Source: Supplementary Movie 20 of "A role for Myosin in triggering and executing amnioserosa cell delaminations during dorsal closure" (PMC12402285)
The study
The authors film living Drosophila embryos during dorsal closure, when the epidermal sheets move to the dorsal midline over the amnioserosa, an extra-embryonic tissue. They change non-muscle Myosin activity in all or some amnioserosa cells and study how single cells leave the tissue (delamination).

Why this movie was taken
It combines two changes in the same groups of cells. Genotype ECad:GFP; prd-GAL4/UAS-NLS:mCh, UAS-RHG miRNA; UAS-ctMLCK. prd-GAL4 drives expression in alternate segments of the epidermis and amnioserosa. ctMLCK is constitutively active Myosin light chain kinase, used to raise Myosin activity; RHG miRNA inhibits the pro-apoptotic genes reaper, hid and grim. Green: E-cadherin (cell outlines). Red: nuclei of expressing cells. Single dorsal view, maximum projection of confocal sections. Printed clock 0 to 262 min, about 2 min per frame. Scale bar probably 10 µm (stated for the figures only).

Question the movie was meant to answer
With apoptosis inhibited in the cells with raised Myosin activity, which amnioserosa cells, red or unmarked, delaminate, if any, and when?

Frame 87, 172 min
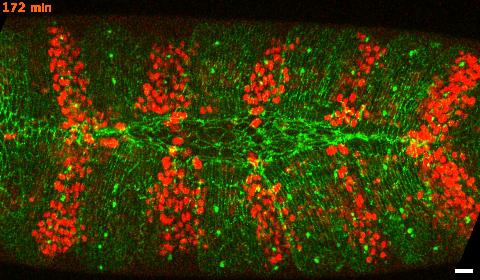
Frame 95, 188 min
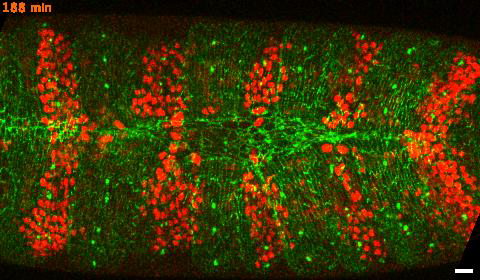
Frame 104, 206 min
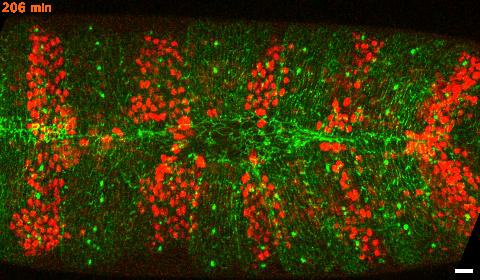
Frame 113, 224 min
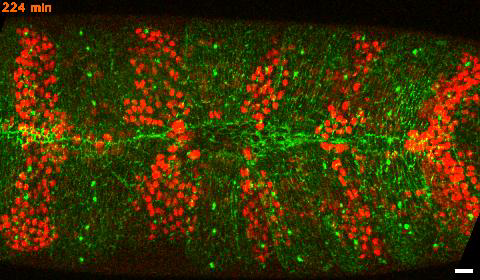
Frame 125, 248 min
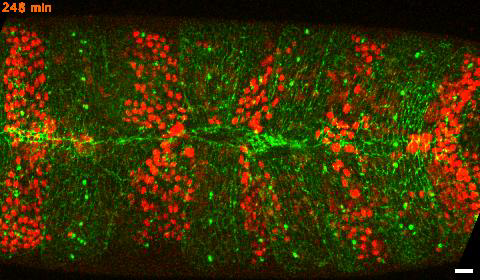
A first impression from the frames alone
Joined marked epidermis forms a patch of small, E-cadherin-rich apices, unlike the thin seam of the unmarked stripe behind it. Seen: from about 164 min, clearly at 186-224 min, E-cadherin in the first stripe makes a honeycomb of small rings several cells wide across the midline. It coincides with marked nuclei, whereas the neighbouring unmarked interval has mainly a single thin line. Strong E-cadherin also overlaps marked dorsal cells in the fourth and posterior stripes. The notes follow amnioserosa only and do not treat ctMLCK as acting on epidermis. Inference: epidermal cells with raised Myosin activity may keep constricted, junction-rich apices after fusion, perhaps in cells that would otherwise be expelled. Alternatives: normal segment-specific morphology, a dorsal ridge or groove, or overlapping layers in projection.

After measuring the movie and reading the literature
Myosin-boosted skin cells form small-celled patch at seam
In the foremost visible marked band of two fly embryos whose skin stripes carry a Myosin activator, cells meeting at the back midline form a patch of smaller, more strongly outlined cells than unmarked neighbours, with or without blocked cell death.

The decisive control is missing: in the paper's reporter-only, MbsN300 and Rab5DN movies, the first stripe after fusion is at the frame edge or blurred, with 1, 0 and 0 scorable frames. What follows rests on two embryos carrying ctMLCK.

As the epidermal sheets zip together, the front fuses first. Once the first visible marked stripe has joined, its midline cells form a honeycomb several cells wide with bright E-cadherin outlines, from about 164-172 min, clear from 188 min and lasting to 262 min. Behind it lies a single thin line; the midline-to-lateral E-cadherin ratio falls from about 2.1-2.2 to about 1.1-1.3. Comparing rings by local nuclear red, marked rings are smaller in 5 of 5 scorable frames and brighter-rimmed in 5 of 5, with pooled medians of 49 and 82 px2. Only 5 of 13 sampled frames had enough unmarked rings. The claim for the fourth and posterior stripes is not upheld.

The paper's ctMLCK movie without RHG miRNA shows the same patch: marked rings are smaller in 11 of 12 frames and brighter in 12 of 12. Blocked apoptosis is therefore not needed, and there is no evidence that these are cells saved from expulsion. In the control embryo's second stripe, the same measurement gives marked smaller in 3 of 8 frames and brighter in 1 of 8, so the method does not manufacture the difference from red nuclei; but that is a different segment.

Several results go against a strong reading. Aspect ratios barely differ, so smaller is shown but rounder is not. The difference narrows late in the ctMLCK movie, reversing slightly at one frame, and unmarked cells in front of, and later behind, the stripe also become honeycombs. Part of the patch-versus-seam contrast is thus probably maturation after fusion.

The best explanation is that raised Myosin activity keeps epidermal apices small and junction-rich; that cause, its cell autonomy and true depth are untested. Anterior segment morphology is the main rival. The source paper's text passages, Fig. 4, Fig. 6 including panel G, and supplementary legends treat amnioserosa only, and panel G precedes the patch; the S6 image could not be opened. The nearest paper opened, PMC9148979, reports that active Rho in engrailed epidermal stripes makes cells isotropic during closure. What remains new is modest: an expected contractility effect seen with MLCK at the fused midline. Control embryos framed on this segment, in single planes, would settle it.

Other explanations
1. Anterior segment-specific morphology, or cells becoming honeycomb-like after fusion (0.25). For: only stripe 1 is clear; unmarked cells in front, and later those behind in Movie 12, also become honeycombs; the control stripe 1 is not testable. Against: marked rings are smaller and brighter at the same time points (5 of 5 and 11 of 12 frames for area), and control stripe 2 shows no such bias (3 of 8). 2. Ridge, groove or depth in projection (0.08). For: single projections, and deep haze is included behind stripe 1. Against: sharp rings for more than 60 min and in a second embryo. 3. Red bleed into green (0.02). Against: green rings surround the nuclei, and red-rich control stripe 2 is not brighter (1 of 8). 4. RHG miRNA rescuing cells that would be expelled (under 0.05 as main cause). Against: patch present with ctMLCK alone; no epidermal expulsion shown.

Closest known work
PMC9148979 (opened, passages) is nearest: Rho-V14 in engrailed epidermal stripes gives isotropic cells during dorsal closure. Same: raised contractility in segmental epidermal stripes changes cell shape. Left as new: MLCK rather than Rho, at the fused midline, with smaller apices and brighter E-cadherin. It cites Greig and Bulgakova 2020 (not opened, not found by search). PMC12402285 (opened, passages): ctMLCK shrinks amnioserosa apices, another tissue. PMC7132776 (not opened; abstract opening): myosin activity and contractility in pupal abdominal larval cells. PMC2882433 (not opened; abstract): normal segment-boundary remodelling in late embryos.

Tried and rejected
Need for blocked apoptosis: rejected, as Movie 12 lacks RHG miRNA and has the patch. Stripe 4 and posterior stripe: not upheld, 0 of 2 in the main movie; stripe 5 of Movie 12 shows only fine mesh and ring strings. Rounder shape: not firmly supported, aspect ratios 1.44 against 1.63 (main) and 1.54 against 1.49 (Movie 12). Negative controls for stripe 1: control 1 scorable frame (marked not smaller, 92 against 87 px2), Rab5DN and MbsN300 0 scorable frames. Watershed areas in the dim interval behind the main patch are not cell sizes. First segmentation script failed and was repeated (36), then refined (40). Six searches (28, 29, 34, 35, 38, 39) returned no report of the patch.

